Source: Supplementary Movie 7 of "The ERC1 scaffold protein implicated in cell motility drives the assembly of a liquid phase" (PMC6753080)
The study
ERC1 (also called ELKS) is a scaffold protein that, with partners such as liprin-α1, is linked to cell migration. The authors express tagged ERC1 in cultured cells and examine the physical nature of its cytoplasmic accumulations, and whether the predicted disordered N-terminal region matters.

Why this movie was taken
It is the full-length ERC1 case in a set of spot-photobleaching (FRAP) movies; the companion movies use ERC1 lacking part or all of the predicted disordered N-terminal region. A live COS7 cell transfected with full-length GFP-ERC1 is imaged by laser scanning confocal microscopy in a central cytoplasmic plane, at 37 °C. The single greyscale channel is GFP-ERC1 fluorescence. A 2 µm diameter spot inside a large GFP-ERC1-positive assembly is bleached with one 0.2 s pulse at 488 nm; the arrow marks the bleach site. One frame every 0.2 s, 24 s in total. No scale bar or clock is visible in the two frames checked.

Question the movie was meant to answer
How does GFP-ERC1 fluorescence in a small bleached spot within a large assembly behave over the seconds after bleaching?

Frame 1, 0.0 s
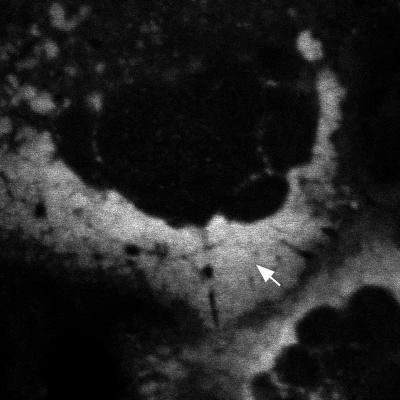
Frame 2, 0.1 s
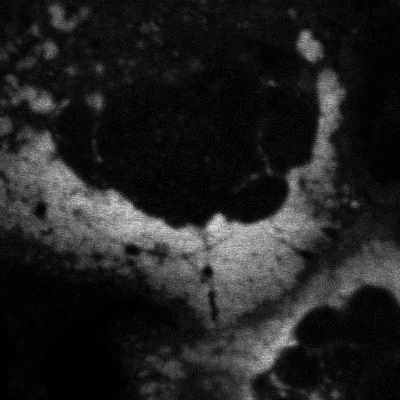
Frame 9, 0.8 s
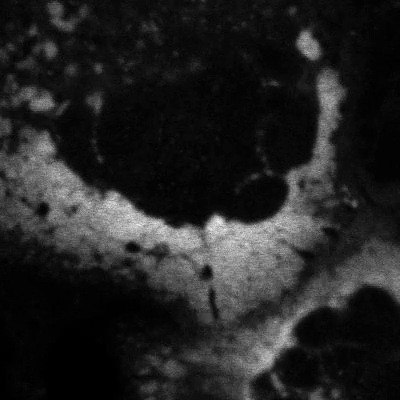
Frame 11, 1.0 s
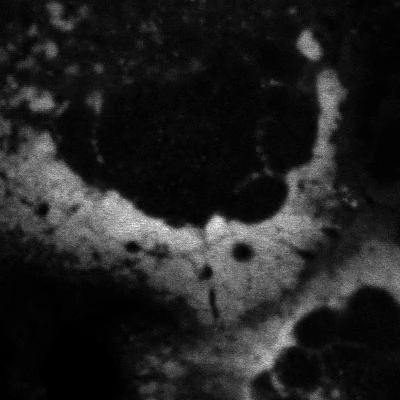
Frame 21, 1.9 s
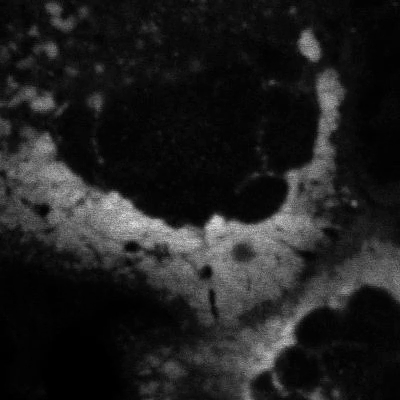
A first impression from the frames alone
The limb necks down to an almost separate lobe, lined up with a body that is already separate. Seen: the limb starts as a continuous band. A neck forms below its tip, pauses in mid-movie, then thins and dims to roughly 0.6 µm (scaled by the 2 µm bleach disc), while the lobe tip rounds. A compact ERC1 body already lies beyond the lobe on the same axis. Established: liquid threads can break into drops by surface tension, but cytoplasmic squeezing can look the same. Inference: bodies may be shed in sequence from a finger of the assembly, a possible source of the small bodies. The pause suggests stepwise outside force or yielding material more than smooth capillary pinching. No complete separation is seen, and the bridge may only be leaving the focal plane.

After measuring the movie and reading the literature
Arm of a protein droplet narrows without separating
In one cell, a thin arm of a large liquid-like ERC1 protein mass narrows to a little over half its width in 13 seconds, mainly from one side, then mostly dims without clear further narrowing and never separates within the movie.

This concerns one neck in one cell, in one optical plane. The cause of the necking cannot be tested here: nothing but GFP-ERC1 is labelled and there is no z-stack.

What is seen. A limb of a large GFP-ERC1 assembly narrows just below its end lobe. Measured at half its own brightness, the neck goes from 16.7 to 9.2 px by 13-14 s and then shows no further trend, while its peak brightness keeps falling, from 96 to 73. At a fixed grey level it appears to shrink from 20 to about 6 px, with a pause and a second thinning, but that second phase largely reflects dimming. Integrated fluorescence at the neck falls 65%. The bridge persists at 68-78% of its dimmer neighbour and brightens slightly at the end. The lobe, the outer body and a lower, initially thinner neck change far less, so global bleaching, drift and defocus are unlikely. After 13 s, though, the neck could be losing depth or leaving the plane, and I cannot tell which.

Asymmetry. To 13-14 s the right edge moves 6.3 px and the left 1.4 px, and a dark cleft opens between two pointed spurs. Over the whole movie, against flanking rows, the split is only about 60:40. The early asymmetry, the spurs and the stable thinner neck favour local indentation or pulling over surface tension alone. Yet the speed is of the order that the paper's capillary velocity predicts, so surface tension may contribute. I put indentation at about 50%, a focal effect at about 30%.

Shedding. Not supported: no body is released. The outer body is separate from the first frame, and its gap to the lobe narrows.

Repeats. One of five other movies shows a comparable cleft: Movie 5, where fission completes. Movies 4, 6, 8 and 9 show none by eye, which is weak evidence of absence.

In print. The source paper already reports ERC1 droplet fission and irregular large condensates, and Supplementary Fig 5 shows this very cell as a still. The nearest mechanism is ER-tubule-marked fission of P-bodies and stress granules. What is left as new is a measured, incomplete neck in one large assembly, a small addition. The Fig 3e scale bar and the stated bleach spot differ by about 2.5-fold, so sizes in micrometres are provisional.

Next: fast z-stacks with ER and microtubule labels.

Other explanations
1. Bridge tilting or moving out of the focal plane, wholly or in the late stage: about 30%. For: after 13 s dimming without in-plane narrowing; lobe and lower limb shift in opposite directions; late slight recovery. Against: half-maximum width truly falls by about 45% before that, with lobe and body area steady. Needs a z-stack; not excluded.
2. Surface-tension pinching alone: about 18%. For: the paper's inverse capillary velocity of about 3.4 s/µm with the textbook viscous-thread factor 0.07 (recalled) predicts about 0.02 µm/s radius loss; half-maximum narrowing to 13 s gives about 0.03 µm/s at 0.1 µm/px, so the order fits. Against: early asymmetry, spurs, stable thinner neck, stop at 13 s. The scale dispute weakens the speed test.
3. Bleaching, global focus, drift or repeated frames: about 2%. Against: local controls.
4. Sequential shedding from a finger: under 5% on this movie; lying along one perinuclear margin accounts for the alignment (inference).

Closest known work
PMC6753080 (source, opened): nearest for the protein; names and shows ERC1 droplet fission. Left as new: kinetics of one incomplete neck on a large assembly.
PMC10088059 (opened, passages): nearest for mechanism; ER tubules cross the neck in 100% of scored P-body and stress granule fissions. Differs: other granules, ER labelled, fission completed; here no agent is seen.
PMC7779554 (opened, passages): review, splitting of stress granules and their dependence on cytoskeleton.
PMC10267580 (opened, passages): ELKS1 condensates and Rab6 vesicles; no necking in those passages.
PMC9106579 (abstract only): microtubules and stress granules.

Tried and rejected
Fixed-threshold width alone: it exaggerated late narrowing because the neck dims; replaced by half-maximum width. The 70-grey threshold failed after 21 s when the neck fell below it. Stepwise thinning from the pause: withdrawn. Strongly one-sided over the whole movie: narrowed to early. Sequential shedding: 0 events; the first gap measure leaked and was redone. Global drift, focus, bleaching, saturation: rejected. Searches for capillary break-up of cellular condensates gave mostly engineering fluids.

